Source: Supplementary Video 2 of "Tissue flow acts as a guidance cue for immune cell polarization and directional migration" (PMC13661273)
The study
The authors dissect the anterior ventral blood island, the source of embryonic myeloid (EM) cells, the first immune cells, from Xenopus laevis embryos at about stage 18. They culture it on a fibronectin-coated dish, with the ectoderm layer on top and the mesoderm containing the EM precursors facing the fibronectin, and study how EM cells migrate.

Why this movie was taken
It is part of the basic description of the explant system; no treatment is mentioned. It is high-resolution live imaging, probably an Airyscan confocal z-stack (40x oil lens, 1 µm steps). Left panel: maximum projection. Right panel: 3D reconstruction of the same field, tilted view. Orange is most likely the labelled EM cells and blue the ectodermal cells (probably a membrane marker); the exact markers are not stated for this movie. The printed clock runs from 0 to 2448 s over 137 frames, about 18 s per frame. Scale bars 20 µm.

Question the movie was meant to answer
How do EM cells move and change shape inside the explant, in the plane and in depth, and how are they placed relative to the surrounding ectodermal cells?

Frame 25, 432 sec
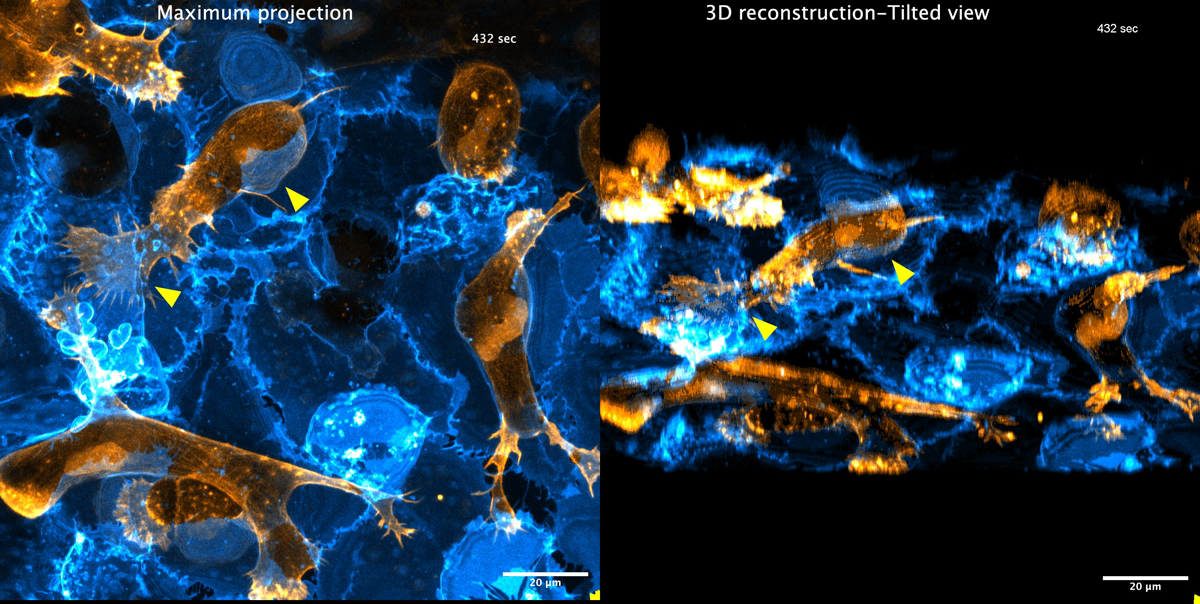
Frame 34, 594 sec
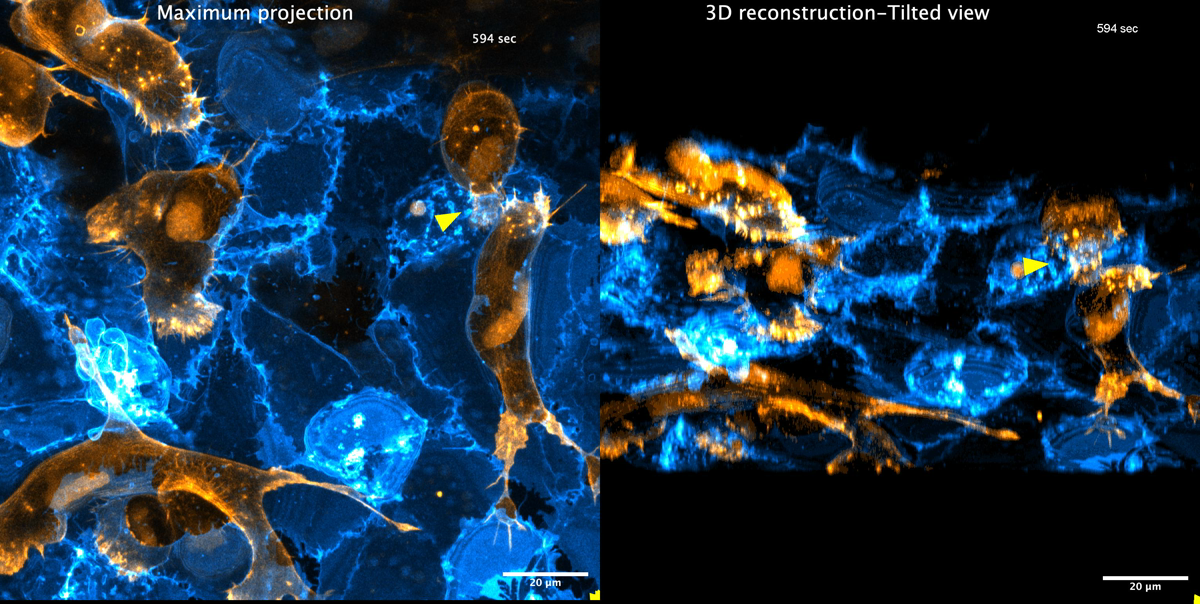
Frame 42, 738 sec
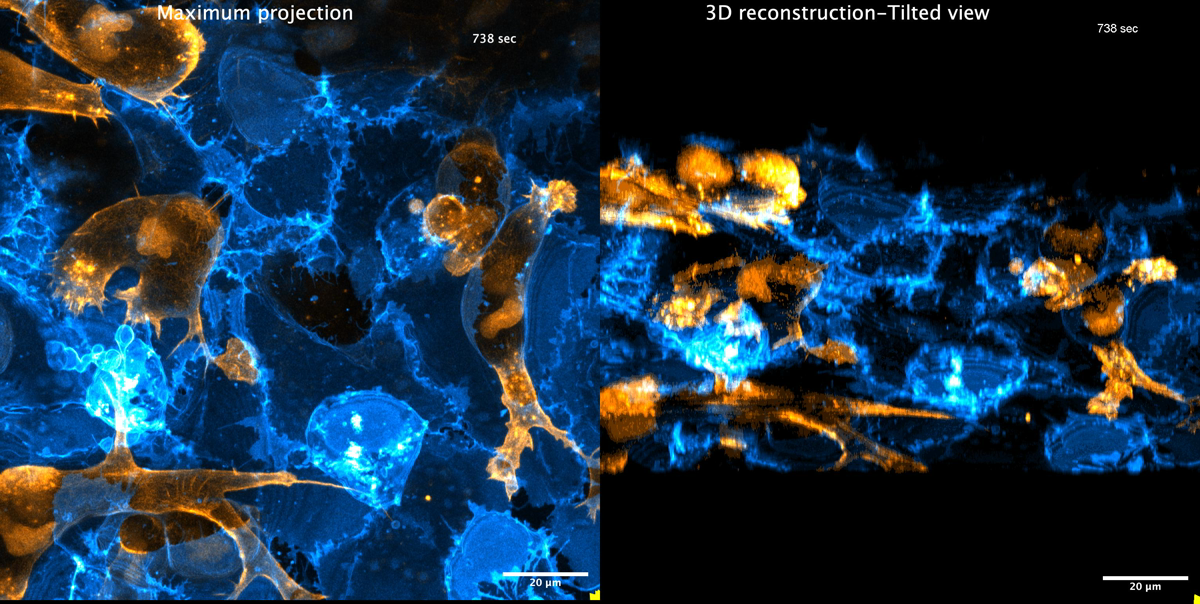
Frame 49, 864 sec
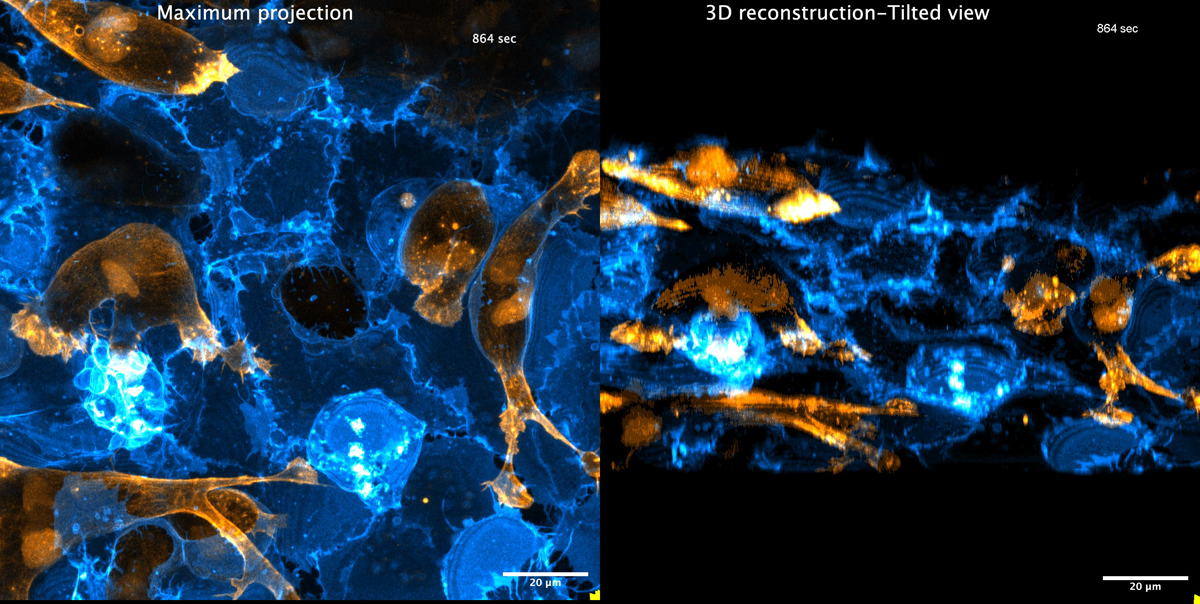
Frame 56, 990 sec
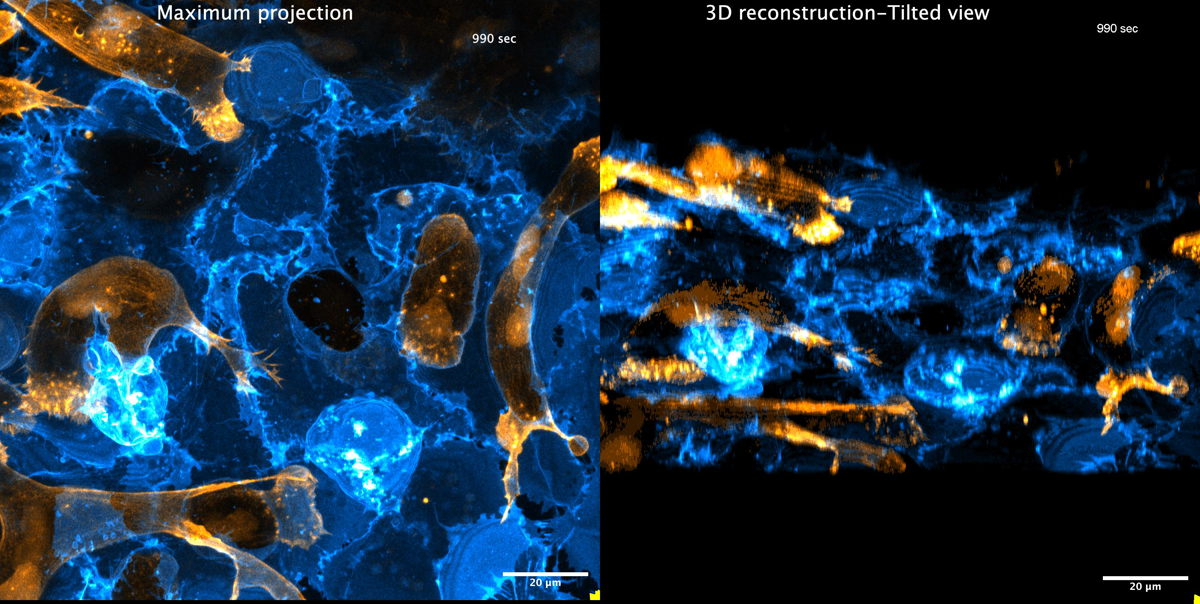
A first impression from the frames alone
An ectodermal cell loses its net of surface folds each time an EM cell crosses it, and regains the net in between. Seen: the net is dense before the rounded EM cell arrives (frames 20-35), sparse or absent while that cell passes and clears its neck (about frames 39-51), and rebuilt after it leaves (frames 56-71 onward). It then vanishes again as the recent arrival's foot and body cross (frames 121-137), leaving a smooth outline even beyond the EM cell's edge. Established: surface folds and microvilli can act as membrane reserves that unfold under stretch. Inference: the EM cell stretches or compresses its neighbour, which yields by spending stored membrane and then recovers in minutes. This would make ectoderm a deformable, self-resetting partner in confined migration. The notes describe only the EM side. The first loss could be partly coincidental, so the two passages are suggestive rather than decisive.

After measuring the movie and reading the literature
One skin-layer cell smooths as immune cells pass
In one frog-embryo explant, one wrinkled skin-layer cell became smoother during both of the two immune-cell passages filmed, clearly so in the second, and its wrinkles came back after the first; why this happens was not tested.

The tests that would establish a cause could not be run: only a projected movie of one field exists, with no original stack, tension probe, ectodermal cortex marker or clean uncrossed control. What follows concerns one ectodermal cell and two immune-cell crossings.

The cell begins covered with a net of bright surface folds, and two immune cells cross it in turn. Where no immune cell overlies it, the folded fraction falls from 0.37 to 0.16 in the first crossing, returns to 0.34, and falls to 0.18 in the second. Thus relief falls in two of two crossings. Under the thick immune-cell body almost no blue signal remains (6-17 grey levels), so much of what the eye reads as disappearance is concealment or displacement.

Only the second crossing passes a stricter test. An area that stays uncovered throughout falls from about 0.18 to 0.06 with steady brightness, which excludes hiding and dimming there. In the first crossing little membrane is free, and it also dims from 169 to 136. Recovery was seen once, over five to eight minutes, and partly reflects newly exposed membrane.

In the second crossing the free part of the cell rounds into a smooth dome as the immune-cell body arrives, six to eight frames after the foot touches. The simplest reading is that the immune cell displaces its neighbour, the displaced part swells, and folds are drawn out. This cause is inferred. The dome may instead present a different face of the cell.

Several measurements go against a simple rule. A small right-hand patch thinned well before the second contact and partly returned while the immune cell was still present. Of two other folded cells, one, split by a dark and possibly unlabelled migrant, shows noisy dips without clean recovery, and a blebbing one stays folded while touched. None of the three other movies opened resolves ectodermal folds.

The source text I read and the peer review file do not mention this; the video is cited only for movement in depth. No figure was available, so Extended Data Fig. 1c remains unseen. The nearest opened paper shows neutrophils unwrinkling during their own spreading; neighbour tension is also known to influence migrating germ cells. What is left as new is a neighbour smoothing, and once re-folding, as immune cells pass. I rate it a single-cell case of a known principle, worth testing in unprojected stacks of many cells.

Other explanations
(1) A different, smoother face of the cell is imaged because the cell is lifted or rotated (about 25%). For: EM cell and lobe move in depth; the test area is fixed in the image, so bulging membrane may replace folded membrane in it. Against: brightness is steady and the lobe surface is visible with z-step rings. Needs the stack; not excluded. (2) Spontaneous fold turnover coinciding with crossings (about 15%). For: right patch thins at 104-116 with no labelled cell crossing. Against: the two deepest whole-cell minima fall in the two high-cover periods, and whole-cell relief stays at about 0.30-0.37 between. (3) Concealment or sampling as the whole account (about 5%): explains much of the visual disappearance and possibly most of crossing 1, but not the uncovered area in crossing 2. (4) Active endocytosis or EM-to-ectoderm signalling (about 5%): untested. Unlabelled EM cells may contribute; dark cell-shaped gaps cross the field.

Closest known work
Nearest opened: PMC5575107, neutrophils carry a wrinkled membrane reserve (about 150% extra) that unwrinkles during their own spreading and phagocytosis. Same: folds flatten during rapid shape change. Differs: self-driven, in the immune cell itself. What is left as new: smoothing and re-folding of a NEIGHBOUR as another cell passes, seen in one cell. PMC10110502 (opened): zebrafish germ cells adapt protrusions to the cortical tension of surrounding cells; opposite direction of influence, no folds. Title and opening only: PMC8735623, Drosophila macrophages infiltrate against tissue resistance by cortical actin; PMC7156592, microvilli and wrinkles as membrane supply in division; PMC9859760, caveolae and dolines as tension buffers at a smaller scale.

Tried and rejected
First texture run gave no output. A 'flat ectoderm' control path drifted over the folded cell and the first lower-cell control used saturated blue (means 199-247); both discarded, so there is no clean uncrossed-cell control. Size-matched patches in the same cell while uncrossed (frames 66-112, n=240): mean 0.318, 1st percentile 0.184, minimum 0.126; the right patch reached 0.05-0.07 at 126-128, but its pre-contact values were also often below the 5th percentile (0.246), so this test is not clean. Cover versus relief: Spearman -0.64, Pearson stronger at a 4-frame lag (-0.84 vs -0.77), but these are autocorrelated frames of one cell, so the p value is ignored. Lower folded cell, split by a dark and possibly unlabelled cell at about frames 78-120: left flank 0.20 at 92 to 0.02 at 98, right 0.24 at 89 to 0.08 at 104, both fluctuating with no clean recovery, the right falling to 0.02 at 137; its upper dome is already smooth early, with a labelled cell beside it, and in the unsaturated measure is folded again around 50-59. Ambiguous. The blebbing left cell keeps folds and blebs while EM cells touch it: against a general rule.

